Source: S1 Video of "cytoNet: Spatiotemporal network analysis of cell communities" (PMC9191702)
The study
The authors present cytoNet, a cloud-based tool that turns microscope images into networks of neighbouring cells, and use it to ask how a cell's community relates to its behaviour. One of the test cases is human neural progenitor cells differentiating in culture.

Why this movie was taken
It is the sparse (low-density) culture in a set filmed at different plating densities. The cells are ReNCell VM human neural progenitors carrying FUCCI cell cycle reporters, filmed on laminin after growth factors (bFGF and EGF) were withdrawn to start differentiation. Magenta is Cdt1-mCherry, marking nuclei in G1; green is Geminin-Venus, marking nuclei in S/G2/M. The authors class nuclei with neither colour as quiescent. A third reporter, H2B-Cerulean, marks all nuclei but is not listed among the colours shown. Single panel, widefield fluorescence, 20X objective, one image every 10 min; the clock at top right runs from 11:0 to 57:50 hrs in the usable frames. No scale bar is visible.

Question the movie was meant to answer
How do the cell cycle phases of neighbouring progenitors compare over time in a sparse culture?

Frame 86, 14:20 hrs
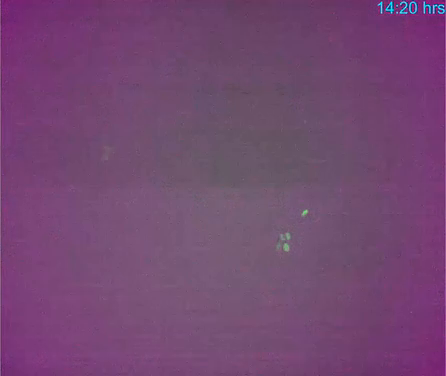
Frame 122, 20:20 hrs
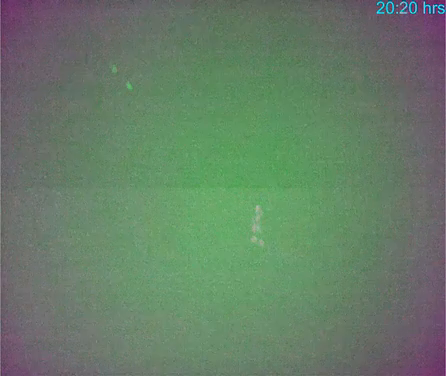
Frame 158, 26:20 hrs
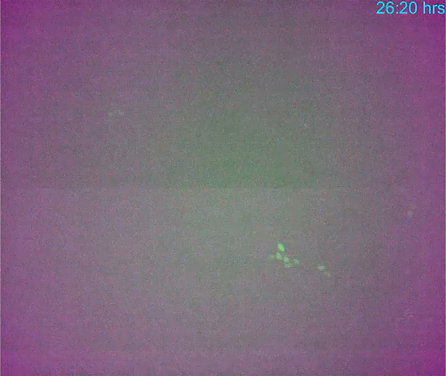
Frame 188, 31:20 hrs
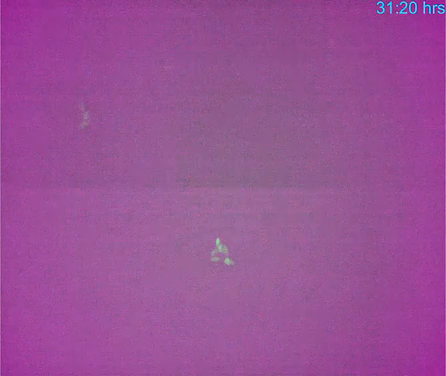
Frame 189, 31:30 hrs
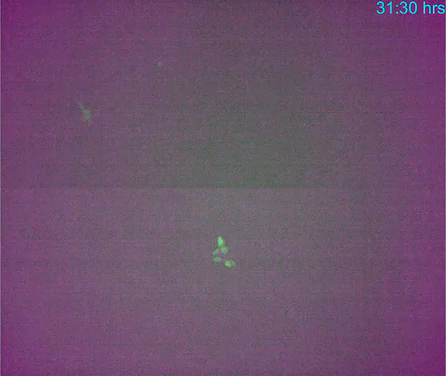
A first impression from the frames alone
Newborn cycling daughters are reporter-dark for about two hours and would be scored as quiescent. Seen: the lone cell splits at 20:00, Geminin is gone at 20:10, Cdt1 becomes visible in both daughters only near 22:20, most of it is gone by about 26:00, and weak Geminin appears by 26:40. A cell that went straight on to S phase was therefore without a clear reporter for a large part of its brief interphase before S. Established: Cdt1 reporters need time to accumulate after mitosis, and early G1 is commonly dark in FUCCI. Inference: under the rule 'neither colour is quiescent', sister pairs just after division become side-by-side 'quiescent' neighbours, which would inflate both quiescence and neighbour similarity, most strongly when G1 is short.

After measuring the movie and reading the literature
Newborn cells can look 'quiescent' to two-colour reporters
Both daughters of one dividing progenitor showed neither cell-cycle colour clearly for about 100 minutes; the authors' overlay never outlined that pair, but in one other followed division it did outline the dark newborn sisters as quiescent.

What could not be tested comes first. Raw mCherry images are not available, so the true onset of Cdt1 is unknown, and the similarity score was not recomputed without newborn cells. The causes below are established knowledge or inference.

A lone neural progenitor divides at 20:00. Both daughters (2 of 2, one division) then carry neither colour clearly. I followed them in the matching phase-contrast movie so that they could be measured while dark. Geminin-Venus falls from about 95% above background at frame 118 to noise at frame 121; Cdt1-mCherry stays above noise only from frame 131. Averaged patches agree, but show faint mCherry at frames 121-123, and single frames also exceed noise. The gap is therefore at most about 100-110 minutes, roughly a quarter of the time to clear Venus. No second gap is established. The cells are sharp in phase while dark, so focus loss is unlikely.

The consequence drawn from this pair is wrong. The overlay never outlines it: no overlay pixel falls in its field over frames 105-169. Outlines derive from the H2B-Cerulean mask, so I infer weak Cerulean. The pair was omitted, not called quiescent.

Elsewhere the claim has mixed support. In one dense-culture division, dark cells are outlined blue from the next frame and linked by edges. But one remains blue over 4 h and was not followed to Venus, so true quiescence is not excluded there. In the main sparse clone's first wave of division, the blue share of outline pixels rises from about 0.3 to 0.55, then falls to 0.14 as magenta takes over. It rises again between magenta and green, and reaches zero when all outlines are green, so those cells were cycling. In the second green-to-magenta wave, blue reaches only 0.21 and drops to 0.01; a later blue rise is tied to no tracked division. Some blue outlines are debris or halos.

Inflated neighbour similarity is not supported. The score is defined for G1 and S/G2/M, and Fig 2f,g plot only those. Dark cells could alter it indirectly, in an untested direction.

The paper does not discuss the dark phase in the passages read, and Fig 2e and S3 Fig add nothing on it. That FUCCI cells are dark in late M or early G1 is already printed (PMC4178124; PMC13079876). What remains is a small caution about what 'quiescent' includes in these movies.

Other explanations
1) Display or detection limit: mCherry is present but hidden. Partly true; early weak signal against a several-fold later level. About 40% that raw data would shorten the gap below 1 h. 2) Focus loss: against, the daughters are flat and sharp in phase at frames 126-133 while dark; about 5%. 3) True quiescence: for the lone pair against, Venus rises within ~6.5 h, under 5%; for the main clone against, it becomes all green; for the dense sisters not excluded. 4) Blue outlines as debris, halos or dim reporters: partly true. Static objects are blue throughout S2, a halo or round object accompanies the dense cell before and after division, and blue is ~0.3 before the first wave. Outline pixels are not cell counts.

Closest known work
Nearest: PMC4178124 (opened) states that Fucci 'black' cells, negative for both markers, are in late M or early G1. Same phenomenon; differs in being human beta-cell lines without neighbour graphs. PMC13079876 (opened) states no sensor intensity in early G1 and very low intensity in the first frames around mitosis, with missed masks; same phenomenon and segmentation issue, no 'quiescent' label. PMC11219882 (opened): no direct statement on the gap in the passages seen. PMC3774768 (abstract only, not opened): G0 and cycling G1 immune cells separated by high and low Cdt1 signal. Left as new: only that this paper's 'quiescent' outlines include such cells in the cases counted here.

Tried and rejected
A check (first photometry run) gave no output and was replaced by a check. Peak search without phase positions found the daughters only when bright. The first dense-movie crop lost the dividing cell at its edge and was re-cropped. A later division in the main clone (around frames 243-244) could not be tracked to individual outlines. Withdrawn: my earlier statement that a whole lineage is absent from the graph; outlined cells appear at the right of the field in later frames (200, 216), and their ancestry was not traced. Similarity was not recomputed: outlines overlap too much in the video. Apparent mCherry in the Venus-bright mother (frames 109-117) was not interpreted because cross-talk cannot be excluded. Literature searches: checks.

